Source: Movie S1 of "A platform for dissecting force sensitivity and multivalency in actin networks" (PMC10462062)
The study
The authors build a purified-protein system for studying how force affects actin-binding proteins in actin networks. There are no cells. Their engineered "capping protein complex" (CPC) carries two mouse CapZ capping proteins joined by a linker with a HaloTag, and is designed to hold two filaments by their plus (barbed) ends, making a "paired filament complex" (PFC).

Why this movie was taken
It is part of the basic characterisation of the CPC. Chicken muscle actin filaments, labelled with fluorescent phalloidin (black), were pre-mixed with dye-labelled CPC (magenta) and placed on a coverslip coated at random, without patterning, with human myosin-5, a plus-end directed motor, with ATP. TIRF microscopy, one panel, room temperature. Coloured arrowheads were added by the authors to mark PFCs. Methods give one image every 2 s; the supplied first and last frames read 07:46 and 07:44, so the clock range is unsure. The CPC concentration used here is not stated. Scale bar 10 µm.

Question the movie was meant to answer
How do actin filaments and CPC behave over time on a surface of active myosin-5?

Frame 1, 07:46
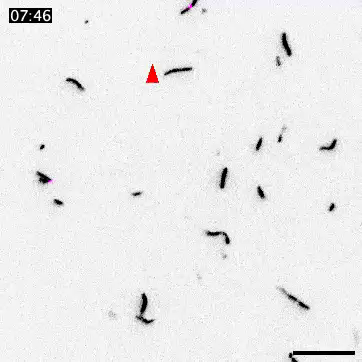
This is a cell-free gliding assay in which surface-bound myosin-5 spends ATP stepping toward the plus ends of actin filaments. Because the motors are fixed to the glass, a free filament should be driven minus end first, its plus end trailing. Phalloidin stabilises the filaments, so changes in length should come mainly from breakage, joining or parts leaving the TIRF layer. CPC, with two CapZ units, can cap two plus ends at once. The two filaments of a PFC then point in opposite directions, so the motors should pull them apart and load the CPC link between them. The movie tests whether such pairs form, hold together and move differently from single filaments.

The clock reads 07:46, so this is a late state rather than the start. Actin is sparse and mostly short, up to about 5 µm, and several fainter or partly faint filaments are probably only loosely held near the surface. CPC is visible at just two places: between two actin segments at the upper edge, as expected for a PFC, and at the tip of a small actin cluster near the left edge. The authors' arrowhead is in the form their legend uses for a PFC about to rupture, but no CPC-linked pair lies at its tip, so that pair has probably already failed. The filament beside it, about 4.5 µm long, shows no CPC. One frame cannot show gliding or polarity.

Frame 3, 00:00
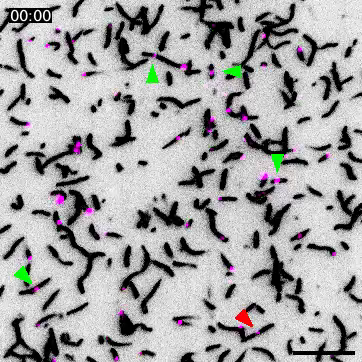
The clock now reads 00:00, so this crowded field is the start of the experiment. Myosin-5 begins with a surface densely covered by actin, most of it in filaments of about 2-6 µm, with many crossings and tangles.

CPC is visible at about 45 sites. Many lie at one filament end, as expected if one CapZ caps a plus end while the other is unoccupied. At the arrowheads CPC sits between two actin segments, the arrangement expected of a PFC, though chance overlap could mimic it in a field this crowded. One marked pair, at lower right, already carries the form of arrowhead that the legend reserves for imminent rupture, so at least this link is thought to be near failure as imaging begins. The largest CPC spots are probably clusters. Most filaments show no CPC and are presumably uncapped or carry undetected complex.

Compared with the sparse field at 07:46, both actin and CPC are far more abundant here, so much of each must later leave the surface or fade; detachment, breakage and bleaching are all possible. No gliding can be judged yet.

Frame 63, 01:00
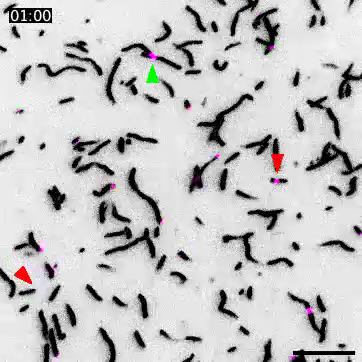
Myosin-5 drives capped filaments minus end first while PFCs stall, and several pairs fail within the minute. Where CPC sits at one filament end, 47 of 50 measurable steps along the filament leave that end at the rear, typically at about 0.3 µm/s, as expected for a capped plus end. CPC between two arms barely moves: the pairs near the upper edge and right of centre keep it in place for the full minute, which makes chance overlap unlikely. Motors on the two oppositely pointing arms are probably in a near-balanced tug-of-war, with CPC carrying the tension.

The links fail abruptly. At lower right, one arm pulls away by 00:02 with CPC at its rear. A small pair with arms of about 1 µm, near the upper one, vanishes whole between 00:28 and 00:30, so there release cannot be told from rupture. The lower-left pair holds both arms and CPC until 00:56; by 00:58 its outer arm has left the line while CPC remains on the inner end of the other. Its CPC also blinks out at 00:50 and returns, so brief dimness does not mean release.

Visible CPC sites fall from about 45 to 13 and actin also thins, suggesting ongoing detachment.

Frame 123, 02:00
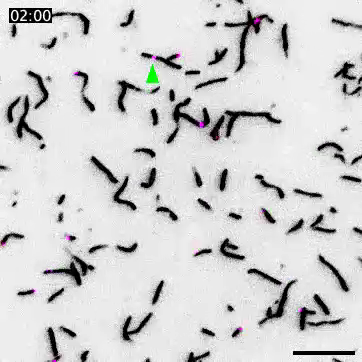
The marked pair near the upper edge still holds, while myosin-5 keeps carrying filaments around it, capped ones again with CPC trailing in 34 of 35 measurable steps. Its central CPC is back in view after crossing filaments hid it around 01:20, so CPC has stayed there for two minutes. With passing actin gone, the arms look unequal, about 2 and 4.5 µm. The tug-of-war therefore need not be balanced by length: stalled myosin-5 heads on the short arm may resist, though adhesion to the glass could also hold it. A few short filaments without visible CPC stay put too, so immobility alone does not identify a PFC.

The marked pair right of centre breaks between 01:02 and 01:04. Its left arm and CPC disappear together, while the right arm, without CPC, stays in place for roughly another 30 s. Losing only one half favours failure between CPC and the right arm over release of the whole pair.

At lower left, CPC repeatedly reappears at the inner end of the surviving segment, so one CapZ probably kept its plus end when that pair failed. Neither remnant glides away, so adhesion or inactive motors probably hold these pieces now that no partner opposes them.

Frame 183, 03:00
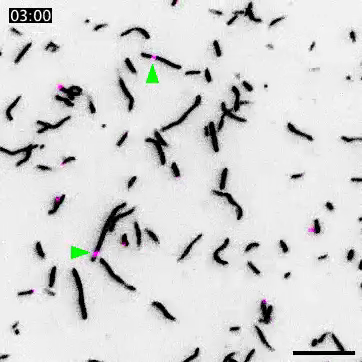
Myosin-5 keeps gliding capped actin past the upper pair, which resists for a third minute. Its CPC and unequal arms keep their positions while filaments cross over them, so the link outlasts repeated contact with moving actin.

A second marked pair settles at lower left after what looks like a one-sided tug-of-war. A short stub is already visible beyond its CPC at 02:38. The pair then slides about 1.5 µm with the long arm leading, and from 02:46 its CPC stays within about 0.4 µm. Motors on the long arm seem to win until the stub's motors, or adhesion, stop them.

Its neighbour, with CPC at one end only, keeps travelling: about 3.8 µm between 02:38 and 02:54, or 0.24 µm/s, with CPC trailing as expected for a capped plus end. Between 02:12 and 02:30 a long, buckling filament with CPC at its rear probably does the same at roughly 0.35 µm/s, although other filaments overlap its CPC end. Capping on one side thus permits travel, whereas CPC between two arms goes with arrest.

The remnant of the earlier lower-left pair keeps CPC at its inner end yet does not glide. Adhesion or inactive motors may therefore also have helped hold that pair.

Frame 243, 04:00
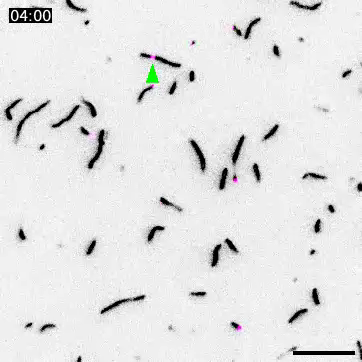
Myosin-5 pulls the lower-left pair apart, while the upper pair holds for a fourth minute. At 03:30, with most passing actin gone, the lower-left pair shows arms of roughly 4.5 and 1 µm around its CPC, again strongly unequal. CPC still joins them at 03:40. By 03:42 a gap opens, and over the next seconds the long arm moves outward: its leading end advances about 2.3 µm by 03:48, and at 03:46 CPC shows on its trailing, inner end. The stub is only a faint trace displaced the other way at 03:44, then gone. CPC therefore probably let go of the stub and stayed on the long arm's plus end. The legend's rupture arrowhead appeared at 03:36, a few seconds before.

The remnant of the first lower-left pair keeps CPC until about 03:36 and is gone by 03:40, so whatever held it was reversible. Several filaments without visible CPC stay in place all minute.

The upper pair is not glued along its length: its long arm's outer end bends at 03:58 while CPC stays put. Actin and CPC sites keep thinning. Near the centre, one filament fades toward one end, probably lifting out of the TIRF layer, which suggests that detachment contributes.

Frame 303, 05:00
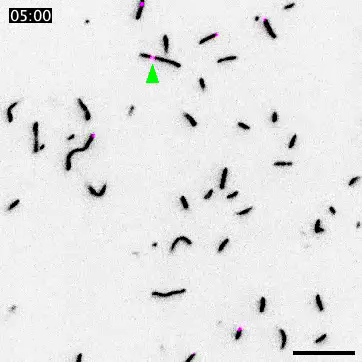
Myosin-5 visibly tears a short PFC in two, while the upper PFC resists for a fifth minute with CPC and both arms in place even as another filament crosses its longer arm at 04:50. The short pair appears at lower right at 04:18, already V-shaped with CPC at the vertex, which suggests that it landed preformed. By 04:20 its two similar arms, each about 1.5 µm, lie in line, as expected when motors pull both ends outward.

The link holds position until 04:40. At 04:42 a gap opens, and by 04:46 the left arm has moved out by about 1 µm, nearly 0.3 µm/s, close to gliding speed, while CPC rides out on the inner end of the right arm. CPC and the left arm are then almost 3 µm apart, and both halves leave the line by 04:48. One CapZ probably kept its plus end while the other let go, though breakage of actin near the link could look similar. Matched arms therefore do not guarantee survival.

Nearby, a short filament swings around its CPC-bearing end, which barely moves all minute. That end is probably tethered, by CPC sticking to glass or by a stalled motor.

Actin is mostly in shorter pieces, and several filaments carry CPC at one end, as expected for single capping.

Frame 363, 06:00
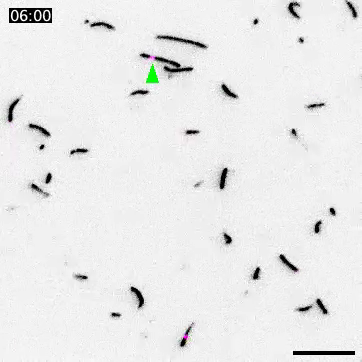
The marked PFC holds against myosin-5 for a sixth minute, keeping its CPC and unequal arms in place while filaments pass close by. Among the movers, one long filament left of centre shows the polarity clearly: between 05:00 and 05:10 it advances along its own path by about 2.4 µm with its CPC-bearing end trailing. That again fits plus-end stepping by surface-bound motors and CPC on the plus end.

A hinged pair seems to be forming near the lower edge. A short filament with CPC at one end stays put from 05:30. A second segment lines up with it across CPC at 05:34-05:36, then leaves. From 05:54 a thinner arm again joins at CPC, missing at 05:56 but back at 05:58 and 06:00, each time at a different angle. Its repeated return to the same CPC favours a linked arm that swings in and out of the TIRF layer over chance overlap, although the first segment may have been a separate filament.

The pivoting filament I described earlier has left by 05:10, so its tether was reversible. Other CPC sites are now few, through detachment or bleaching. The filament near the centre stays fixed without visible CPC, so nonspecific adhesion still competes with tug-of-war as an explanation.

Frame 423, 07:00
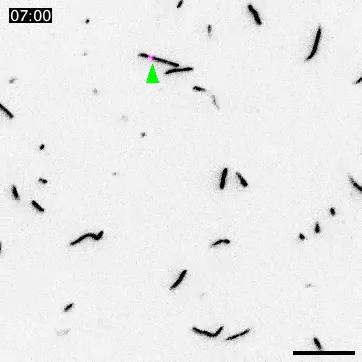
The upper PFC still withstands myosin-5 after seven minutes, but it is not rigidly stuck. CPC and both arms creep together by about 0.3 µm toward the short-arm side, mostly after 06:20, while the fixed central filament stays put. That is far slower than gliding, and favours near-balanced opposing motors over firm adhesion, with the short arm perhaps slightly winning. The link survives another filament crossing the long arm at 06:20.

The hinged assembly near the lower edge turns into a straight PFC and then fails. Its CPC-bearing stub stays in place through 06:14; at 06:16 a second arm lies folded beside it, at 06:18 CPC is clear at the vertex, and by 06:22 arms of about 1 and 2.7 µm lie nearly in line. Motors gripping the loose arm probably pulled it straight. CPC still joins both arms at 06:42. At 06:44 the long arm is gone and CPC remains on a short piece displaced about 1 µm toward the stub's side; by 06:46 that has left too. CPC probably stayed with the stub when the link failed.

Below the centre, actin curls into a tight loop by 06:40 without visible CPC, probably because motors push a filament against a pinned site. By 07:00 only the upper PFC clearly retains CPC.

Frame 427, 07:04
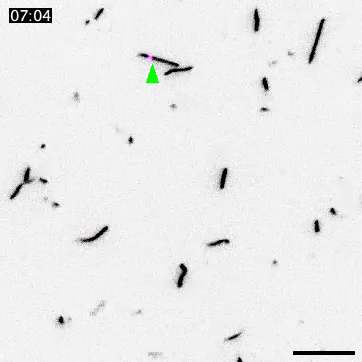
Actin is exchanging between the myosin-5 surface and solution faster than gliding can explain. Within 2 s, a 2 µm filament beside the fixed central one vanishes, while new multi-micron actin appears near the left edge. At a gliding speed of roughly 0.3 µm/s, 2 s allows only about 0.6 µm of travel, so detachment and landing are more likely. At this density about a quarter of the visible pieces have no counterpart within 1 µm in the next image, so rearrangement now reflects exchange as well as gliding.

Partial lifting is also likely. A bent filament at lower left seems to shrink from about 5.5 to 2.7 µm at 07:02, then recovers with one end fading at 07:04. The same filament probably lifted and resettled, though replacement is possible. Some apparent shortening need not be breakage.

The upper PFC stays on the surface throughout. Its CPC dims at 07:02 and is clear again at 07:04 in the same place, so brief dimming does not mean the link was lost.

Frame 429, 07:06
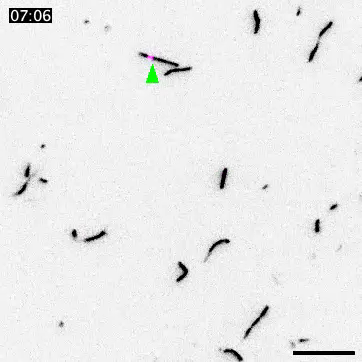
Many filaments are held by myosin-5 at only part of their length, leaving the rest free to flex out of the TIRF layer. Below the centre, one filament keeps its right end in place while its other end swings down and fades; its visible length rises from about 3.5 to 5 µm, so part of it was probably out of the layer before. The long upper-right filament keeps its lower end while the upper swings by about 1.4 µm and its middle nearly disappears. Faint signal bridges the gap, favouring a lifted arch over severing.

The nearby hooked filament folds to roughly a right angle without visible CPC. Motors could be pushing its ends together, but a hinged pair with undetected CPC is also possible.

Exchange continues: a 2 µm filament at upper left vanishes and a roughly 6 µm one appears near the lower edge. The upper PFC, by contrast, stays straight and in place with central CPC. Opposing tension could explain this, although the central filament stays equally still without visible CPC.

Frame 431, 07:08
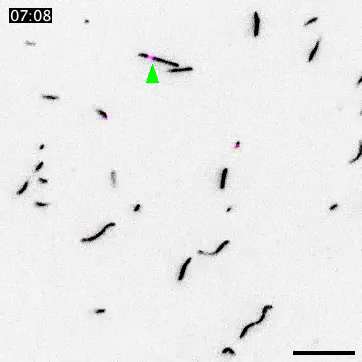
Short actin filaments are landing from solution, and some bring CPC with them. Within 2 s about ten pieces of roughly 1-2.5 µm appear, mostly on the left and near the centre, while a few others vanish. Two arrivals carry CPC at one end, probably singly capped plus ends. Labelled CPC therefore still persists in solution, so detachment may explain some of the earlier CPC loss without bleaching.

Bound filaments remain flexible. The right-angle filament straightens at a similar length of about 3.7 µm, fitting elastic recoil once a motor lets go, though a hinged pair could also open. At lower left, a split filament becomes one continuous curve of about 6 µm, supporting a lifted arch. At upper right the opposite occurs: the bridge disappears and the segments lose alignment, so I should reopen severing or replacement there.

The upper PFC keeps its arms and central CPC in place, as does the unmarked central filament.

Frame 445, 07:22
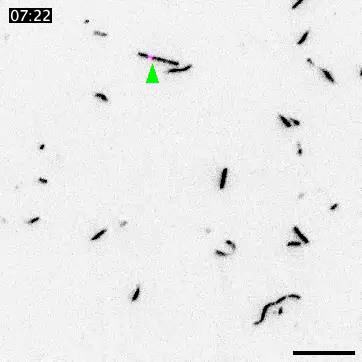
Myosin-5 is gliding some filaments slowly while others keep binding, lifting and leaving. The CPC-bearing filament that landed at upper left moves about 2.6 µm in 14 s, unevenly. Its first steps carry the CPC end at the rear, again fitting a capped plus end. Its CPC fades at 07:12, is faintly back at 07:14 and is then undetectable although the filament stays, so blinking is followed by release or bleaching. At lower right, a wavy filament without visible CPC advances its upper end by about 4 µm, roughly 0.3 µm/s.

Below the centre, a filament of about 2.5 µm with faint CPC near its middle lies on the surface at 07:10 and 07:12 and is gone by 07:14. It could be a short-armed PFC that soon detached or broke, or an overlap.

I should correct my landing count: two pieces at left became one filament of about 7 µm by 07:10, so they were probably two contacts of a single arch. It later fades and leaves. The hooked filament below the centre repeatedly opens and folds without CPC, favouring flexible, partly held actin.

The upper PFC keeps its central CPC and arms in place. The similarly still filament near the top edge leaves by 07:22, while the central one remains.

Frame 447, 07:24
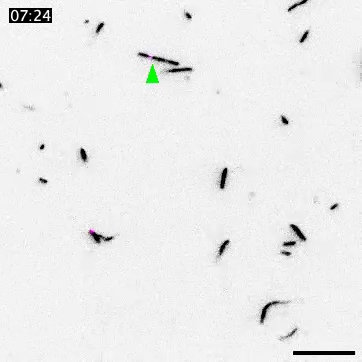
A CPC-bearing actin assembly appears on the myosin-5 surface within 2 s, at lower left, where a roughly 3 µm filament without visible CPC lay at 07:22. CPC now sits at one tip, with a compact segment of about 2 µm and a thinner, longer arm spreading from near it. This could be a PFC folded at its link, with both plus ends at the vertex and the arms not yet pulled apart, or one capped filament overlapping another. Landing from solution is likely, but reorientation of the resident filament with CPC binding or dye recovery cannot be excluded.

Partly held actin also relaxes. The hooked filament below the centre opens into a nearly straight one with a fading lower end, and the wavy lower-right filament smooths into a single bend while its far end fades, probably as contacts release. Several short filaments leave and others land.

The upper PFC keeps both arms and central, dimmer CPC in place. The unmarked central filament is equally still.

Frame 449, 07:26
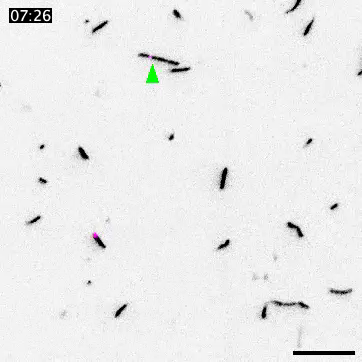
The CPC-bearing assembly at lower left resolves into one capped filament, so I should correct my suggestion that it might be a folded PFC: overlap now looks more likely, although loss of a second arm by rupture remains possible. The thinner arm is gone, leaving a filament of about 2.4 µm with CPC at one end. It shifts by roughly 1 µm along its length with the CPC end trailing, the direction expected if myosin-5 drives a plus-end-capped filament, though at about 0.5 µm/s settling may add to gliding.

At lower right, the long filament's faded far end reappears, extending its visible contour from about 7 to 9 µm while its corner dims. Surface contact has probably shifted along it, so its earlier fading was lifting. Its lower end advances about 0.8 µm, consistent with continued gliding. A nearby straight filament kinks without visible CPC, perhaps buckled by motors.

Several short filaments arrive as others leave, while the upper PFC and central filament hold position.

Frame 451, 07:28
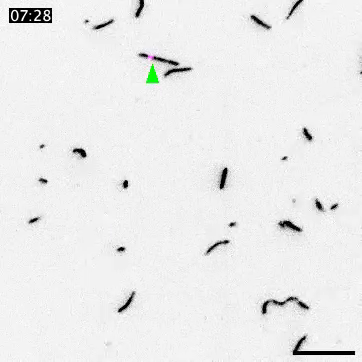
Myosin-5 lets the CPC-capped filament at lower left go: it disappears within 2 s. The nearest new piece lies about 3.5 µm away, lacks visible CPC and is too far to reach by the gliding measured earlier, so detachment is likelier. CPC now remains visible only at the upper PFC.

Elsewhere, partly held actin settles onto the motors. The hooked filament below the centre goes from about 2 to 4 µm, and the PFC's neighbour from about 3 to 4.4 µm, each with one end fixed. The central filament keeps its length, so better focus alone cannot explain this. At lower right, the long filament's faint corner fills in, confirming a lifted stretch rather than a break.

That filament's lower end moves back by about 0.7 µm as its middle bends, so I should withdraw its last advance as evidence of steady gliding; motor compression or trapped thermal bends could explain the waves.

The PFC holds position with brighter CPC, consistent with its link surviving the earlier dimming.

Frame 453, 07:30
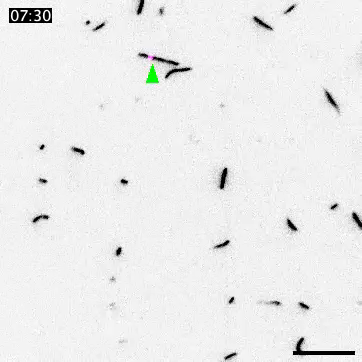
Myosin-5 is losing its grip on parts of several filaments, so the settling I described two seconds ago was not lasting. The filament below the centre keeps its right end in place, but its visible length drops from about 4 to 2.5 µm as the lower-left end fades. At lower right, the long filament is reduced to a dim stretch and a short far segment that has stayed in place, with a gap of almost 3 µm between them. Lifting of the middle and loss of the other end fits best, but breakage is again possible because nothing bridges the gap.

Two short pieces left of centre turn sharply while barely changing position, as expected if each is held near one point and free to swivel. Exchange continues: the lower-left filament leaves, while a roughly 4 µm one appears at right, more than 6 µm from the nearest lost filament and too far for gliding.

The upper PFC keeps both arms and central CPC in place; no other CPC is clear.

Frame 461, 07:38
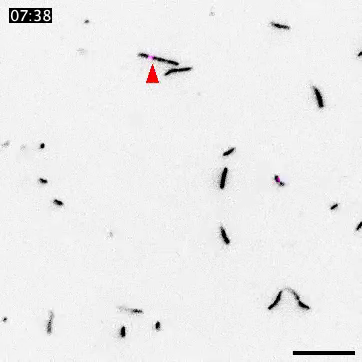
Myosin-5 still holds both ends of the long lower-right filament while its middle flexes. The gap I saw at 07:30 is bridged by 07:32, and the contour recovers to about 9 µm between ends only 6-6.5 µm apart, so lifting is now much likelier than the breakage I left open. Its apex later fades again. The filament below the centre behaves like one pivoting on a held end: it shrinks to a spot at 07:32, then returns pointing in a new direction from nearly the same place, although replacement is possible.

CPC-bearing actin still reaches the surface. Two short segments with CPC between them appear near the lower edge at 07:34 and are gone by 07:36; another tiny assembly appears right of centre at 07:38. Both could be short-armed PFCs arriving preformed, with too few motor contacts to stay, or overlaps.

The upper PFC keeps both arms and central CPC. The authors' arrowhead has now changed as it did before earlier losses, but the pair itself shows no failure yet.

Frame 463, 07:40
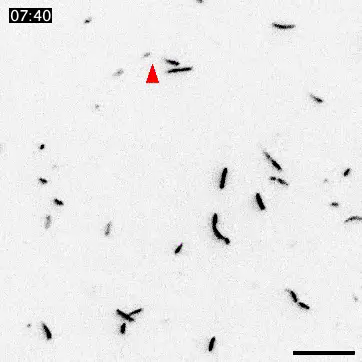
The long-lived upper PFC comes apart within 2 s, after resisting myosin-5 for more than seven and a half minutes. CPC is undetectable, only a faint 1 µm trace remains near the short arm, and the long arm has lost its inner half, leaving about 2 µm with its outer end in place. Losing actin along with CPC rules out dye bleaching alone. If the link ruptured, the freed inner end may have lifted from the surface, but the arm could instead have severed, carrying CPC away. The remnant does not yet glide outward as a released arm should, so rupture is not proven.

The unmarked central filament still stays put, so adhesion remains a possible contributor. The long lower-right filament loses its left half by lifting or breaking. Meanwhile about ten filaments land, one with faint CPC at its tip. The tiny assembly right of centre may persist as two aligned pieces without visible CPC, though replacement is possible.

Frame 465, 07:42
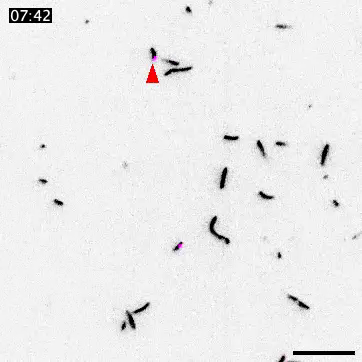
The upper PFC's link has lost its tension and has probably failed. Its short arm returns at about 1.5 µm, with CPC clearly on its inner end, close to the former link position. CPC was therefore probably not carried away with a severed piece at 07:40; the short half may simply have lifted out of the TIRF layer. The short arm now points nearly upright, out of line with the long arm, so the straight shape held for more than seven minutes is gone. About 1.6 µm without visible actin separates CPC from the long arm, whose inner end fades toward it. CPC staying on one arm while a gap opens resembles the earlier pair failures at lower left and lower right. A lifted stretch could still bridge the gap, or the long arm may have broken near the link.

The small filament below the centre stays while its tip CPC brightens, so brief dimness at 07:40 need not mean CPC release.

The curved filament bows further between nearly fixed ends, perhaps from motor pushing. Other short filaments land and leave, while the unmarked central filament stays fixed.

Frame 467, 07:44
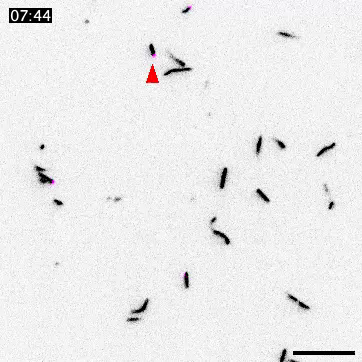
Myosin-5 now seems to be carrying the two halves of the upper PFC apart, the strongest evidence so far that its link failed. The short arm advances about 0.5 µm along its length with CPC trailing, roughly 0.25 µm/s, matching earlier gliding and a capped plus end. The long arm's outer end shifts about 1 µm the other way, while its inner end swings and fades. That is fast for gliding, so settling may contribute. The neighbouring filament stays fixed. CPC probably let go of the long arm and stayed on the short one, although severing near the link could look the same.

The curved filament keeps both ends nearly fixed while faint actin bridges its gap, indicating lifting.

CPC also appears at three other filament tips. One lies more than 5 µm below the last such filament, too far for gliding, so exchange continues. At left, actin fans out from CPC, either swivelling there or a folded pair.

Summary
Surface-bound myosin-5 steps toward actin plus ends, so it should push single filaments minus end first and pull a PFC's oppositely pointing halves apart against CPC. Both behaviours are visible. Where CPC sits at one filament end, that end trails in 175 of 182 measurable steps along the filament, typically at about 0.3 µm/s. CPC between two arms barely moves. At 00:00 actin is dense and CPC marks about 45 sites; by 04:00 about five remain, and many filaments pivot, flex, land or detach.

Marked PFCs mostly fail within about a minute. In the clearest case (04:40-04:46) the two halves move apart by almost 3 µm, with CPC riding on one. The lower-left pair separates similarly at 03:42-03:48. One pair, with arms of about 2 and 4.5 µm, keeps central CPC until 07:38, loses its straight shape at 07:40, and separates at 07:42-07:44 with CPC on the short half. At 07:46, the first frame supplied but the last in time, both halves are gone.

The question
The movie largely answers it. PFCs form, or land preformed (04:18), stall for seconds to minutes, and rupture abruptly, while singly capped filaments glide with CPC at the rear. In six of the eight marked pairs CPC is seen on one half after failure (00:02, 00:58, 03:46, 04:44, 06:44, 07:42). In one pair an arm and CPC vanish together (01:04), and one pair disappears whole (00:30), so rupture and detachment cannot be told apart there.

The movie does not measure tension. Some filaments without visible CPC stay equally still, and there is no ATP-free or CPC-free comparison to show that motors, rather than time, break the links. CPC and actin decline overall mainly with visible detachment; CPC in the long-lived PFC keeps similar brightness for seven minutes, which argues against strong bleaching there, but this is one surviving spot.

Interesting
CPC usually stays with one half. This suggests that one CapZ releases its plus end while the other holds, although actin severing near the link or linker breakage could look similar. Without load, capping protein stays on a plus end for about 30 min (PMC10326068), so failure within about a minute is consistent with load speeding release. Confidence is moderate for CPC retention and low for the load effect, since a few marked pairs are not a lifetime sample. Label the two CapZ units differently and compare lifetimes with and without ATP.

Unequal arms can coexist with stability. The longest-lived PFC had arms differing about twofold, whereas a matched pair ruptured after about 20 s. Before it stalled, the lower-left pair slid with its long arm leading (02:38-02:46), so length may decide the direction but not the lifetime. Confidence is low; relate lifetime to arm lengths across many PFCs and several motor densities.

Some filaments without visible CPC barely move. The central one keeps its place for the whole late movie. Inactive motors, glass adhesion or undetected CPC are all possible. Test with CPC-free actin, better surface passivation and removal of inactive motors.

